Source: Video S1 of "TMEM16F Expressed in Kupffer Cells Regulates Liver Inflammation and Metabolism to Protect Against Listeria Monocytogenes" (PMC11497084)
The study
The authors infect mice with the bacterium Listeria monocytogenes and test what TMEM16F, a calcium-activated lipid scramblase of the plasma membrane, does in the infection, including in Kupffer cells, the resident macrophages of the liver.

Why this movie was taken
It is part of the intravital microscopy of the liver in living mice, used to follow Kupffer cells and bacteria in real time. Mice were injected intravenously with 5×10^7 CFU of GFP-expressing Listeria and imaged about 12 h later. Two panels are shown side by side: wild type (WT) on the left, TMEM16F knockout on the right. Green is GFP Listeria; red is anti-TIM4 and blue is anti-F4/80, both labelling Kupffer cells, so overlap of the two looks magenta. White arrows are drawn on both panels; in the matching figure they mark Listeria-containing Kupffer cells. Each panel has its own clock (h:min:s), running from 0 to about 1 h; frames are roughly 1 min apart, estimated from the clock and frame count. Scale bar 10 µm.

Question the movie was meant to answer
What happens over time to infected Kupffer cells and the bacteria associated with them, and does it differ between the two genotypes?

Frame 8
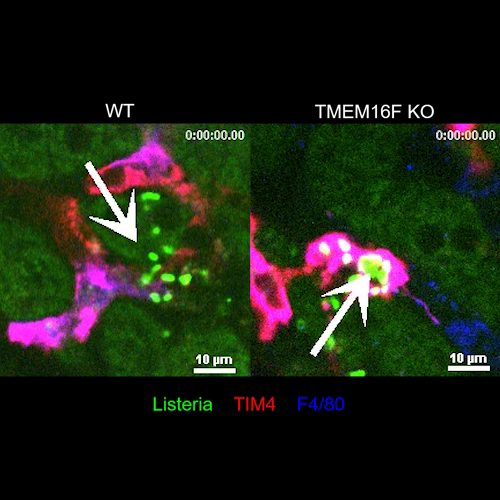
Kupffer cells live in the liver sinusoids, where they catch blood-borne bacteria and normally kill them in phagosomes. Listeria resists: in other work, its pore-forming toxin listeriolysin O opens the phagosome, freeing bacteria to grow in the cytosol, and can also perforate the plasma membrane. Calcium entering through such pores can activate TMEM16F, which moves lipids between membrane leaflets, exposing phosphatidylserine and, in some cells, aiding membrane repair. The movie asks whether losing this scramblase changes the fate of infected Kupffer cells and their bacteria.

About 12 h into infection, both genotypes already carry Listeria. In the WT, Kupffer cell processes positive for TIM4 and F4/80 curve around a weakly labelled, roughly hepatocyte-sized area, and separate rods lie within it and along its lower edge. One optical plane cannot settle whether those rods are inside a thin part of the Kupffer cell, in a neighbouring hepatocyte or outside cells. The knockout Kupffer cell is more compact and strongly labelled, with several bacteria in its body and a dense mass about 8 µm across at the arrow, probably intracellular growth or a packed vacuole. A few bacteria lie nearby. The two cells therefore start with different burdens and arrangements, so later changes must be judged against each cell's own start.

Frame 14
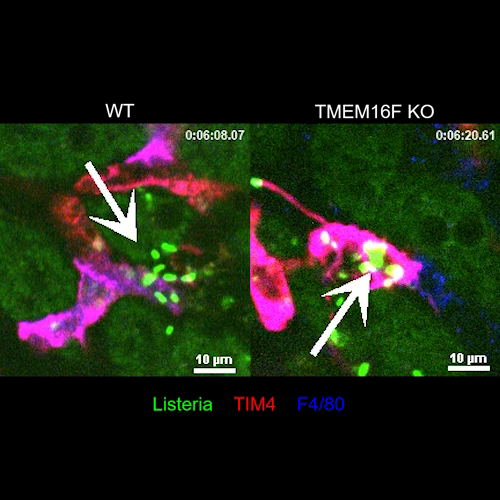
The knockout Kupffer cell is pushing a bacterium out at the tip of a membrane tube, most likely by Listeria's actin-based motility. In other work, the bacterial protein ActA recruits Arp2/3 in the cytosol, and the growing actin tail drives the bacterium against the plasma membrane until it bulges into a protrusion that a neighbouring cell can engulf. Nothing protrudes at about 3 min; a minute later a rod leads a short stalk, and by 6 min the TIM4-positive tube is nearly 20 µm long. The tip advances about 7–8 µm/min, within the range known for this motility. One rod disappears from the adjacent lobe as the tube emerges, so it is probably the same bacterium. Actin is unlabelled, so a host-driven extension carrying a bacterium remains possible. The dense bacterial mass stays behind.

The WT rods mostly hold their places, though the upper ones fade, perhaps by leaving the focal plane. One protrusion cannot yet be attributed to losing TMEM16F.

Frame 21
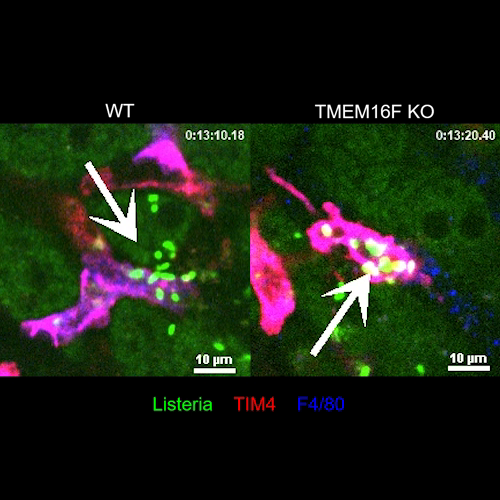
The knockout Kupffer cell's protrusion has stopped advancing and is parting from the cell at its base, rather than being reeled in from its tip. The leading rod leaves the field by about 7 min. By 9–11 min the TIM4-positive tube ends inside the field again, bare, but mostly because the tissue drifts; relative to the tissue its far end pulls back only about 2 µm by 13 min. Its base thins at 10 min, and by 12–13 min a gap separates it from the cell, beside a new blunt stub. In cultured epithelial cells, loss of the protrusion's tail accompanies its closure into a vacuole in the neighbour (PMC12421892), so severing would fit bacterial transfer. Uptake is not shown, and a sloping tube leaving the plane would look similar. Meanwhile the dense mass loosens into separate clusters along a narrower, lobed cell body, probably as the cell remodels. The cell keeps its surface labels, with no sign of lysis.

In the WT, most rods stay near the Kupffer process. The upper rod's return to brightness supports focal drift rather than killing. By 13 min two rods lie there, from division or a second entering the plane. They sit beside a round dark area, probably a hepatocyte nucleus, making hepatocyte infection more plausible.

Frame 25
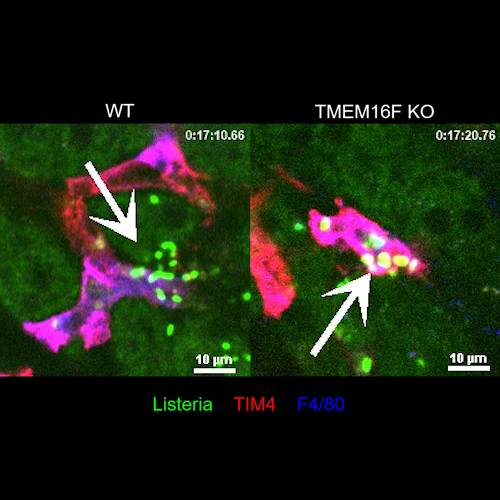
The WT Kupffer cells are remodelling their surface while their lower bacterial group barely moves. TIM4-positive membrane from the upper cell spreads toward the left-hand process between 14 and 15 min, and by 17 min it forms paired edges around a dark strip, probably a flattened process or sinusoidal space. The lower cell also pushes out a broad lobe at 16–17 min. This argues for living, motile macrophages, though a plane shift may reveal some membrane. The upper pair of rods turns and becomes one by 15 min, which favours movement through the plane over division.

In the knockout, the separated tube keeps shortening from its cell-side end, from about 14 to 9 µm, while its far end stays nearly put. That favours severing over retraction, but nearby hepatocyte nuclei also fade, so the tube may partly be leaving focus. The bacterial clusters resolve into rounded bodies 2–3 µm wide along one edge, possibly clumps or vacuoles. Their host remains intact, with no evident clearance or lysis in either genotype.

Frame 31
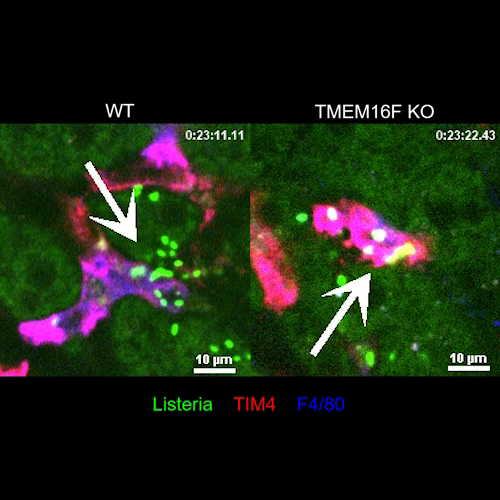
The knockout Kupffer cell is gathering its bacteria into fewer, tighter groups. The rounded bodies along its edge begin to merge by 18–19 min and form one oblique mass about 7 µm long by 23 min, while the diffuse central cluster tightens into a spot. Vacuole fusion or cytoskeletal repacking could do this, as could rotation or a focal shift, so the smaller bacterial area does not prove killing. The other spots now overlap both TIM4 and F4/80, hinting at membrane-bound compartments carrying surface label, though overlying membrane could look the same. The last of the tube is gone by 18 min, its fate unresolved.

In the WT, the lower cell's lobe pulls back and re-extends within minutes, and its bacteria-bearing end becomes an F4/80-rimmed, dark-centred pocket, possibly a vacuole or membrane fold. Three small bacteria lie there where two rods lay before; division or a change of plane could explain this. Another bacterium appears against the upper Kupffer process at 19 min and remains. Neither host lyses.

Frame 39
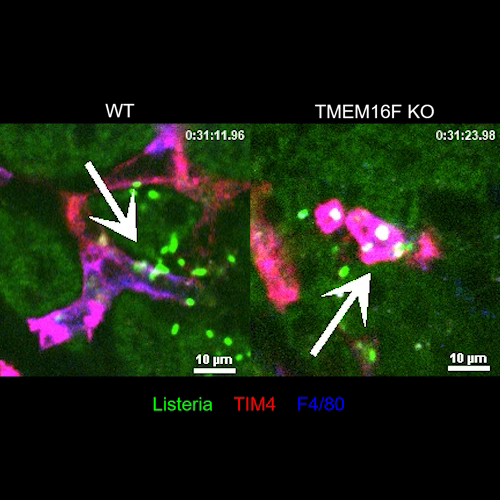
The knockout Kupffer cell looks divided into lobes in this plane, but this is more likely a slice through the edge of an intact cell than break-up. By 26 min a deep constriction isolates its left lobe, which rounds up with one bacterial spot, and by 31 min the mostly TIM4-positive right end is also nearly cut off, at the site of the oblique bacterial mass. Over the same minutes the surrounding hepatocyte pattern departs furthest from its starting plane, and the neighbouring Kupffer cell stays a diffuse patch without the dark centre it first showed. Bridges between the lobes could therefore lie just out of focus, although early fragmentation is not excluded. The oblique mass shrinks to a few small spots while the central spot becomes larger and rounder, which repacking or the same plane change could explain better than degradation. The lobes keep both labels, so lysis is not shown.

The WT lower cell opens its pocket into two prongs around a dark gap, which favours a membrane fold over a sealed vacuole. One bacterium stays at the lower prong's tip; the other two disappear from the pocket by 28 min, at least one perhaps joining the neighbouring cluster, where Kupffer membrane increasingly overlaps bacteria. The upper rods pack into an upright chain, and another rod appears to the right around 26–27 min and stays. The host remains motile.

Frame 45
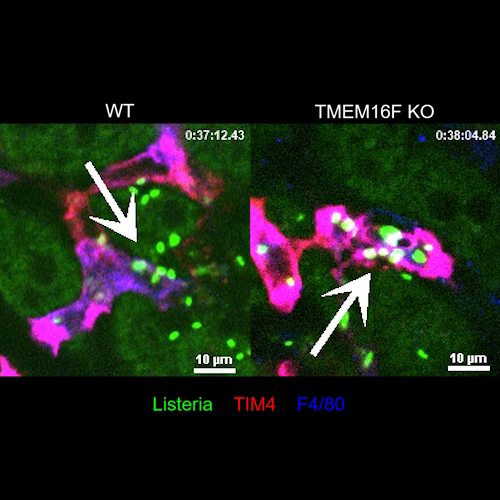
The knockout Kupffer cell proves to be one continuous, heavily infected macrophage when the focal plane returns. Until 36 min its lobes change little, while bacterial signal lengthens along the upper edge and strengthens near the right end. Then, across a longer gap between images, TIM4- and F4/80-positive membrane joins the lobes around at least eight bacterial spots. The neighbouring Kupffer cell's dark centre and its TIM4-positive bridge to the infected cell, both present in the first 12 min, come back at the same moment, so this is a refocus close to the early plane, not sudden growth. The earlier shrinkage of the bacterial mass was therefore not clearance. Set against about 12 min in nearly the same plane, the cell has nonetheless changed: its left half is now an open network of strands around dark gaps, and its bacteria are spread over more sites. The neighbour holds bacterial spots too, but transfer through the bridge is not shown.

The WT Kupffer cell closes its two prongs into one tapering process by about 34 min, leaving the tip bacterium outside visible membrane. Its bacterial cluster separates into distinct rods, and more appear beneath the upper process, through division or entry into the plane. Neither host visibly lyses.

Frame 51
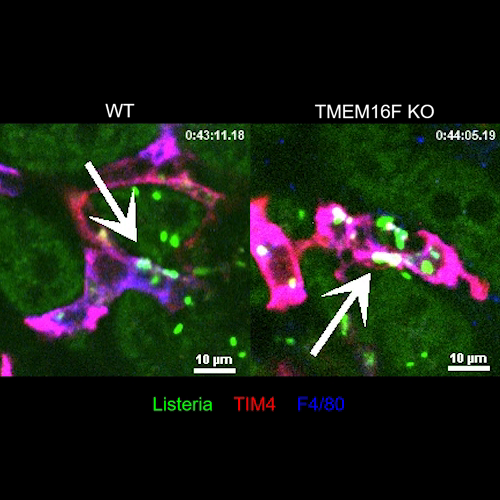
The knockout Kupffer cell is actively extending its far end despite its heavy bacterial load. This end lengthens by about 10 µm over six minutes, first as a broad front, then as a narrow process with a swollen, TIM4-positive tip; the surrounding tissue holds still, so the growth is real in this plane. It is slower than the earlier bacterium-led tube and carries no visible bacterium, so host actin-driven crawling or probing is likelier than Listeria propulsion. Behind it, membrane opens around the upper bacterial cluster, leaving it beside a dark gap with little overlying label. The bacteria may be in thin cytoplasm, a large vacuole or outside the cell; lysis is not shown. The lower spots pack into a bar. In the neighbouring parenchyma, one rod lengthens and becomes two by 44 min, suggesting division, though two overlapping bacteria could have separated.

In the WT, thin TIM4-positive processes more completely surround the hepatocyte-like area, while several rods remain inside. This strengthens the case for hepatocyte infection. Upper rods become fewer, probably by leaving focus, and the lower cluster persists.

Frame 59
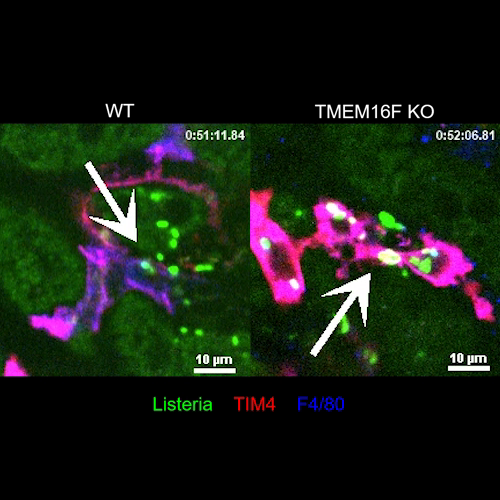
The WT parenchymal bacteria are probably replicating. One rod in the hepatocyte-like area lengthens by 48 min, narrows at its middle by 50 min, and reads as two cells end to end by 51 min, as expected for division across a septum; two overlapping rods sliding apart would look similar. They lie near a round dark area, probably a nucleus, further supporting hepatocyte infection. The WT Kupffer cell changes from a broad sheet into two narrow, F4/80-rich limbs between 46 and 47 min. So abrupt a change is probably partly a new plane, and leaves a bright bacterium at its edge with little overlapping membrane; escape is not shown.

The knockout Kupffer cell pushes its far process about 6 µm further by 48 min, then draws it into a thin, beaded strand while the body behind it rounds up. The swollen tip looks detached at 51 min but joined by a neck at 52 min, so severing is not established. The upper bacterial cluster compacts into an oval body at the cell's edge with almost no overlying label. The lower bar contracts into an oval within the bridge between the lobes, while spots in the right lobe cluster. Neither host visibly lyses or clears its bacteria.

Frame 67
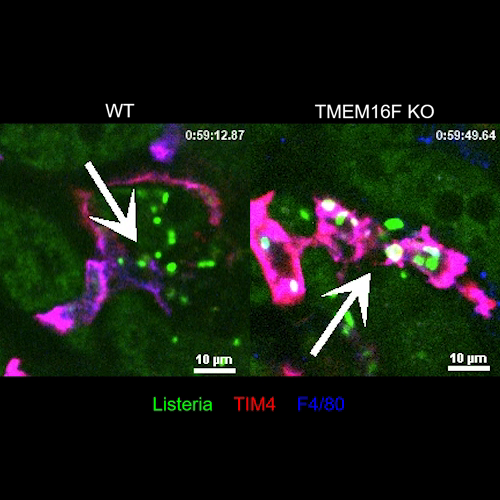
The knockout Kupffer cell breaks apart in this plane: the membrane bridge between its two bacteria-bearing lobes gives way between 55 and 57 min. The bridge is still a continuous TIM4-positive band, 2–3 µm thick, at 55 min. A minute later only a faint haze spans the gap, by 57 min none remains, and it stays absent to 59 min. The surrounding tissue and the neighbouring Kupffer cell's own bridge hold steady, so a focal shift is a poor explanation, although a link above or below is possible. The oval bacterial mass that lay in the bridge ends as a compact ball on the edge of the right lobe, with short TIM4-positive projections around it, like a torn or retracting edge. The left lobe becomes lacy, with dark spaces between strands, perhaps from vacuolation or membrane damage. This fits fragmentation of a heavily infected macrophage, but nothing here reports membrane leakage. The swollen tip rejoins by a neck, then nearly separates again.

The WT end-to-end pair stays aligned for 8 min, favouring linked daughter cells over chance overlap. The WT Kupffer limbs thin, leaving more bacteria without visible membrane, but the whole tissue dims by about a fifth, so plane or signal loss contributes.

Over the hour, neither host visibly clears its bacteria. The knockout macrophage is the more heavily loaded and the one that splits, but one field per genotype cannot attribute this to TMEM16F.

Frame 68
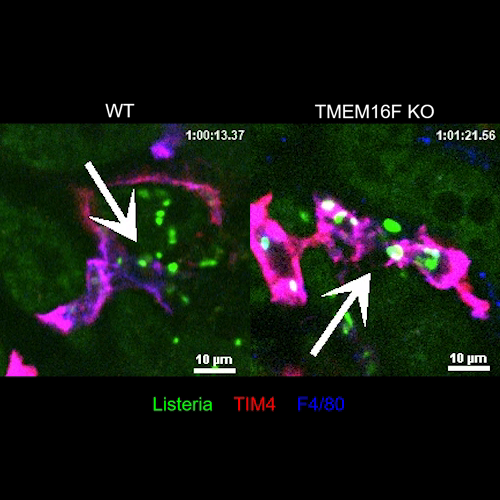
The knockout Kupffer cell stays split in this plane, and its right lobe still behaves as a connected, labelled cell piece. The bridge to the lacy left lobe has now been missing for about five minutes while the surrounding tissue keeps its pattern, so the separation is lasting rather than a flicker of focus; a link above or below this plane is not excluded. The swollen tip, nearly separate a minute and a half ago, is joined again by a TIM4-rich neck. Its repeated reconnection argues against stable severing there and suggests a thin strand moving through the plane or changing calibre. Behind it, a dark crescent widens between the bacterial cluster and a thick membrane rim, and one of the two lower bacterial bodies fades. A spacious vacuole or a membrane cup around the bacteria would look like this. So would tilting of the lobe, so the fading is not evidence of killing.

In the WT, the Kupffer limbs barely change. More rods appear near the top of the hepatocyte-like area, too many for division in one minute, so they probably entered the plane. The end-to-end pair persists. Neither host visibly clears its bacteria.

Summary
Kupffer cells capture blood-borne *Listeria* in liver sinusoids. In other work, escape from the phagosome lets the bacteria grow in the cytosol and spread by actin-driven protrusions. Listeriolysin pores admit calcium, which can activate TMEM16F.

Both genotypes are infected from the start, 12 h after injection. WT Kupffer processes border a hepatocyte-like area containing separate rods, and the lower cell keeps remodelling. By 51–60 min its visible membrane is two thin limbs, partly through focal change and dimming, while many rods persist outside visible Kupffer label. An end-to-end pair from about 51 min suggests division.

The knockout cell begins compact, with a dense bacterial mass. A bacterium-led tube extends at 4–6 min, loses its visible link to the cell by 12–13 min and is gone by 18 min. The mass separates into rounded clusters by 17 min and regroups by 23 min. The lobed look at 26–36 min is mostly a focal drift, because a return near the early plane at 38 min shows one continuous cell. From then the plane holds. The far end extends about 10 µm by 44 min, and at 55–57 min the bridge between the two bacteria-bearing lobes gives way and does not return by 61 min.

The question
The movie answers partly. Bacteria persist in both genotypes for the hour, without demonstrated clearance. The knockout Kupffer cell, with bacteria concentrated in strongly labelled lobes, splits in the imaged plane (55 against 57 and 61 min), which fits fragmentation. The WT Kupffer cell remodels without a comparable break, and many bacteria lie beyond its visible membrane, probably in a hepatocyte.

The two cells already differ in load and arrangement at time zero, focal drift prevents reliable bacterial counts, and nothing here reports membrane leakage. In the study's companion movie, about 1 h after a higher dose, propidium iodide enters an infected knockout Kupffer cell from about 35 min while the infected WT cell stays negative for the whole recording. That makes loss of membrane integrity a plausible cause of the splitting, but it is a different cell and time, and one field per genotype cannot attribute the difference to TMEM16F.

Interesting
1. Splitting of the knockout Kupffer cell, 55–57 min. The bridge fails within about two minutes while the surrounding tissue stays in plane. It could be fragmentation after membrane damage; Kupffer cell death by necroptosis is reported in *Listeria* infection (PMC5874734), and strong remodelling or a link out of plane remain possible. Confidence in the in-plane break is high, in its cause low. Test with a membrane-impermeant dye and whole-cell volumes in many cells of both genotypes at matched bacterial load.

2. Bacterium-led tube, knockout, 4–13 min. This could be cell-to-cell spread by ActA-driven motility. In other work, listeriolysin damage exposes phosphatidylserine on protrusions, which TIM-4 on a recipient macrophage recognises (discussed in PMC12421892), so a scramblase could matter here. I am fairly confident that a rod led the tube, but not that a neighbour received it. Test with Lifeact reporter mice, a phosphatidylserine probe and ActA-deficient *Listeria*, imaging volumes with neighbouring membranes labelled.

3. Persistent paired bacteria in the WT parenchyma, about 51–60 min. A rod that lengthened, narrowed and stayed aligned suggests replication in a hepatocyte next to the Kupffer cell, perhaps a local route of spread. My confidence in division is moderate, and in the host's identity somewhat lower. Test with a septum or growth-dilution reporter and a hepatocyte membrane marker.

